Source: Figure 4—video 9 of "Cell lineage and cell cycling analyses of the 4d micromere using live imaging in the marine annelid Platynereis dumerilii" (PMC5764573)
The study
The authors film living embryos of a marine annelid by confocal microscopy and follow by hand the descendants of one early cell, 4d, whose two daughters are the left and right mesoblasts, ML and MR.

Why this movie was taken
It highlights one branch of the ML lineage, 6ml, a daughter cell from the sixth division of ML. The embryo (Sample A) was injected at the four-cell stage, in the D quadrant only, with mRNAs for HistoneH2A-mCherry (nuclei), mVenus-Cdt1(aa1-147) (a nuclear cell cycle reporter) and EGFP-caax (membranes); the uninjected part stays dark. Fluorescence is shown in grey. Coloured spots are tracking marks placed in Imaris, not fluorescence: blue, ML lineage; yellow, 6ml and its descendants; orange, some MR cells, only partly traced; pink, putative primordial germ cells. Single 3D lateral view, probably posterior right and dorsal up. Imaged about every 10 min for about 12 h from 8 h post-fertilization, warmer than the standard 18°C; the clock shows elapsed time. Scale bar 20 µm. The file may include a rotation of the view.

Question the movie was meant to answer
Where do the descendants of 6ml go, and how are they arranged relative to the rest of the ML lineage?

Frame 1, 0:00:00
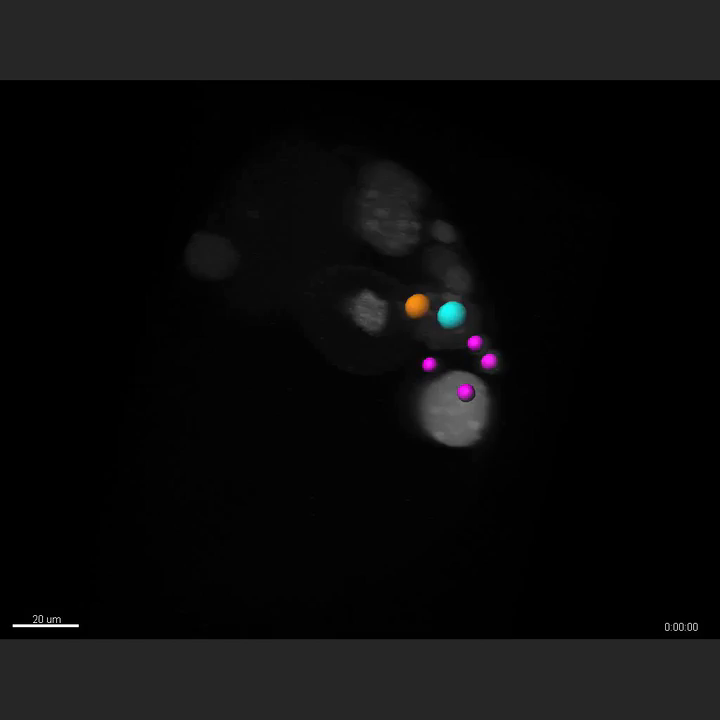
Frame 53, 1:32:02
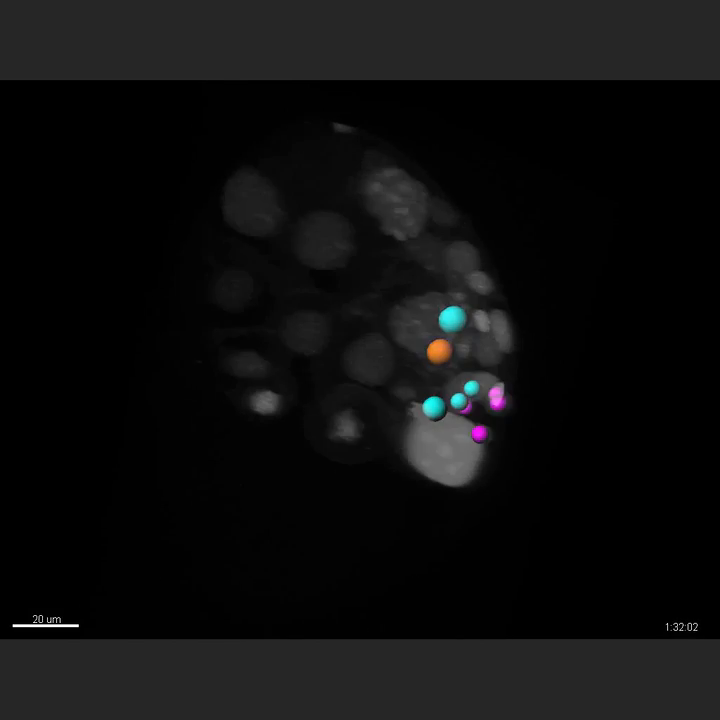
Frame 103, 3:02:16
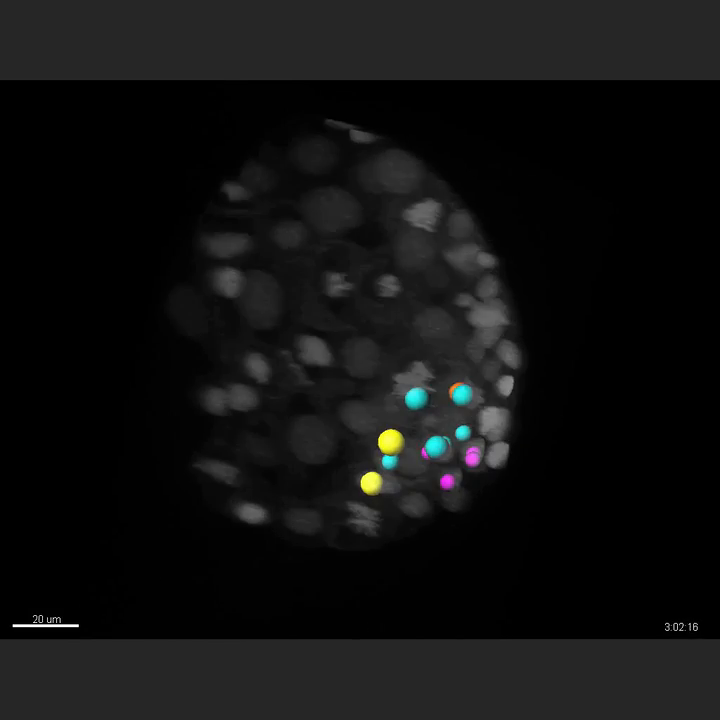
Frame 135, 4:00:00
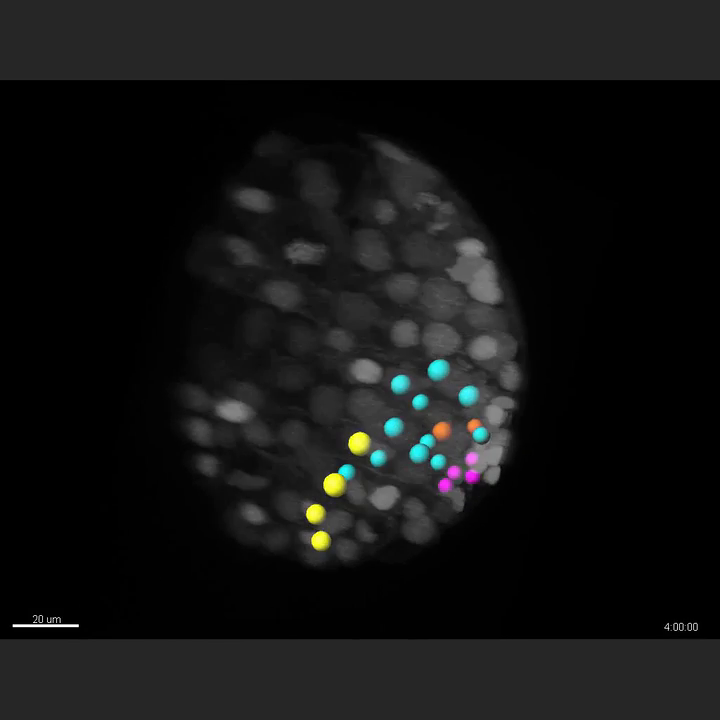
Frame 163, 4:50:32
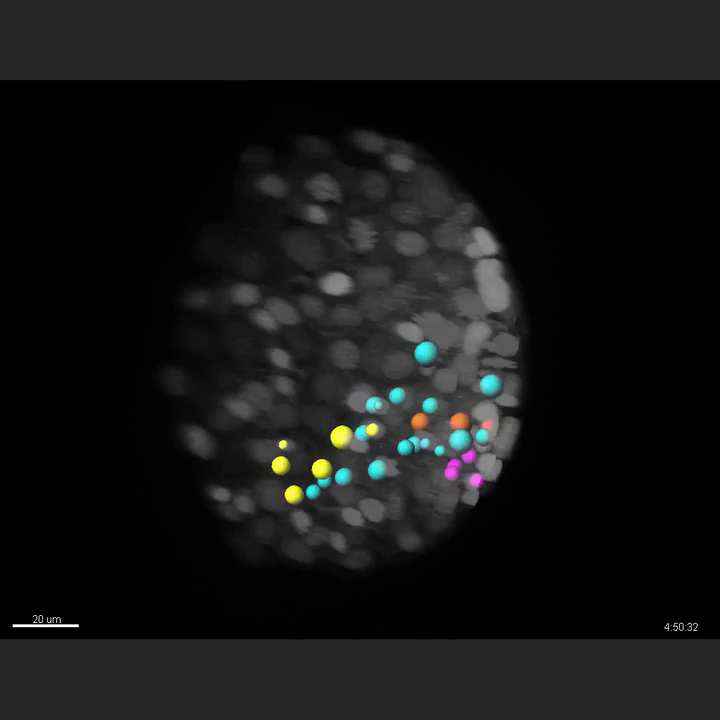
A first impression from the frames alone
Later-born ML daughters wait less time before their own first division. The small 3ml and 4ml marks, present by about 0:13 and 0:41, still look single near 2:59, so they have waited over about 2 h. 5ml, marked by about 1:10, is a pair by about 3:02. 6ml, marked by about 1:50, splits by about 2:41. 7ml, marked by about 2:23, is probably two cells by about 3:20. First-cycle length therefore seems to fall from over 2 h to under 1 h along the birth series, while mark size rises. A size- or inheritance-dependent cycle could make clone size graded from the start. It could also explain why the early buds contribute no named block at the end. The identities of 3ml to 5ml come from companion tracks and birth order.

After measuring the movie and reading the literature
Small early mesoderm cells wait longer to divide
In one worm embryo, the three smallest-marked of seven daughters of the left mesoderm stem cell waited over three hours before first dividing, while the four larger ones waited from under one to about two hours; whether size or fate is the cause is untested.

The left mesoblast ML buds off daughters with different futures: 1ml and 2ml are putative germ cells that stop dividing, 3ml and 4ml probably go to the head, 5ml to a cryptic segment, and 6ml to 8ml to the three larval segments. The first reader saw that later daughters seem to wait less before their own first division, and inferred the identities of three of them.

What is untested comes first. Everything here is seven cells in one embryo, on the authors' manual tracks. The movies opened are repeat views, not repeats. Cell volumes, other embryos and the right side could not be measured, so the cause is open.

The observation holds. I opened companion movies in which each branch alone is yellow and counted true time points of about 10 min. From birth to first division, 3ml waits 25 steps (about 254 min), 4ml 22 (224 min), 5ml 11 (112 min), and 6ml, 7ml and 8ml 5 each (51 min), within about one step. Births match the paper's panels.

Two features change the reading. The decline is flat from 6ml on. And the small last cell, 8ML, waits 19-20 steps, so birth order fails at the end. Size does better: 3 of 3 small-mark cells waited at least 19 steps and 4 of 4 large-mark cells at most 11, and the paper independently calls 3ml, 4ml and 8ML small. Against a graded size rule, 5ml waits twice as long as 6ml at nearly equal mark size, and 8ML less than 4ml with a slightly smaller mark. Fate changes wherever the wait does. I put size, or something inherited with it, at 0.5, and a fate programme at 0.3.

The reader's further idea, that slow first cycles explain why early buds form no named block, is only partly fair: a late start reduces clone size, but the authors say 3ml and 4ml progeny leave the imaged volume.

The paper already draws the waits to scale in its lineage trees. The passages I read do not state them or link them to size, and the Discussion groups 3ml to 8ml as fast-cycling against slow 8ML, which the first cycles of 3ml and 4ml do not fit. Several supplements stayed unopened at the call limit. The general rule is known: in the snail Ilyanassa many of the longest cycles belong to small daughters of very unequal divisions, and in C. elegans cycle length falls with cell volume.

Verdict: a real pattern, plotted but unremarked, and a new case of a known kind. Next test: birth volumes against waits, left and right, in samples A to C.

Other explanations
1. Fate-specific cycle programme, size incidental (0.3). For: pPGCs never divide in the movie, 3ml/4ml probably head, 5ml cryptic segment, 6ml-8ml true segments, 8ML growth zone; each change in wait matches a change in fate, including 5ml against 6ml, which size handles badly. Against: nothing here excludes it; it predicts no particular order of waits.
2. Shared timing signal or stage gate releasing the small early cells (0.1). For: 3ml and 4ml, born three steps apart, divide at the same time point, tp26. Against: one coincidence of two cells at 10 min sampling.
3. Birth order itself, a counter in ML (0.05). For: falls from 3ml to 6ml. Against: flat for 6ml-8ml, and last-born 8ML waits 19-20 steps.
4. Tracking error or a hidden early division (0.05). For: manual marks, small crowded cells, and the authors call late 3ml/4ml tracing unreliable. Against: one continuous mark in each dedicated movie, and the published tree has the same heights (but it is the same tracking, so not independent); the authors' doubt concerns later stages.
5. Frame repetition, rotation or uneven frame blocks: rejected; waits were counted in true time points.

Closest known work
Nearest: PMC2676505 (Ilyanassa cell lineage, opened, passages): many of the longest cell cycles occur in small daughters of highly asymmetric divisions, with identity-specific lengths. Same rule, in a snail. Left as new: stated numbers for seven ML daughters in one Platynereis embryo, and the last-born 8ML breaking birth order.
PMC5764573 (source, opened): same embryo and tree; waits are drawn but not stated or tied to size.
PMC4309120 (C. elegans, opened, passages): cycle duration correlates negatively with cell volume by lineage-specific power laws; volumes measured there, not here.
PMC3724503 (Crepidula 4d, opened, passages): 4d lineage with a mitotically quiescent germ-cell candidate; no size-wait series in the passages read.
PMC6805352 (Platynereis brain lineage, opened, passages): stereotyped, region-specific cycle lengths in the head, not 4d.
Fischer and Arendt 2013 (Platynereis mesoteloblasts), cited by the source, did not come up in the searches and was not opened.

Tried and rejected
Counting waits in raw frames was rejected because blocks are uneven (4-8 frames); 71 detected time points were used. Blob counts alone were not trusted where marks overlap; 4ml at frame 103 and 6ml at frame 91 were resolved by area or by eye. Second-cycle lengths of 3ml/4ml daughters were unreliable from occlusion; the tree suggests about 11-13 steps, not relied on. Mark size as a measure of cell volume was rejected: tracer-set, two groups, and it does not order the waits within a group. The Cdt1 phase of 3ml/4ml could not be read: marks cover the nuclei and the movie is grey. Folder other15 (8ML lateral, fig4-video15) was already decoded in the sandbox and was used for 8ML only.

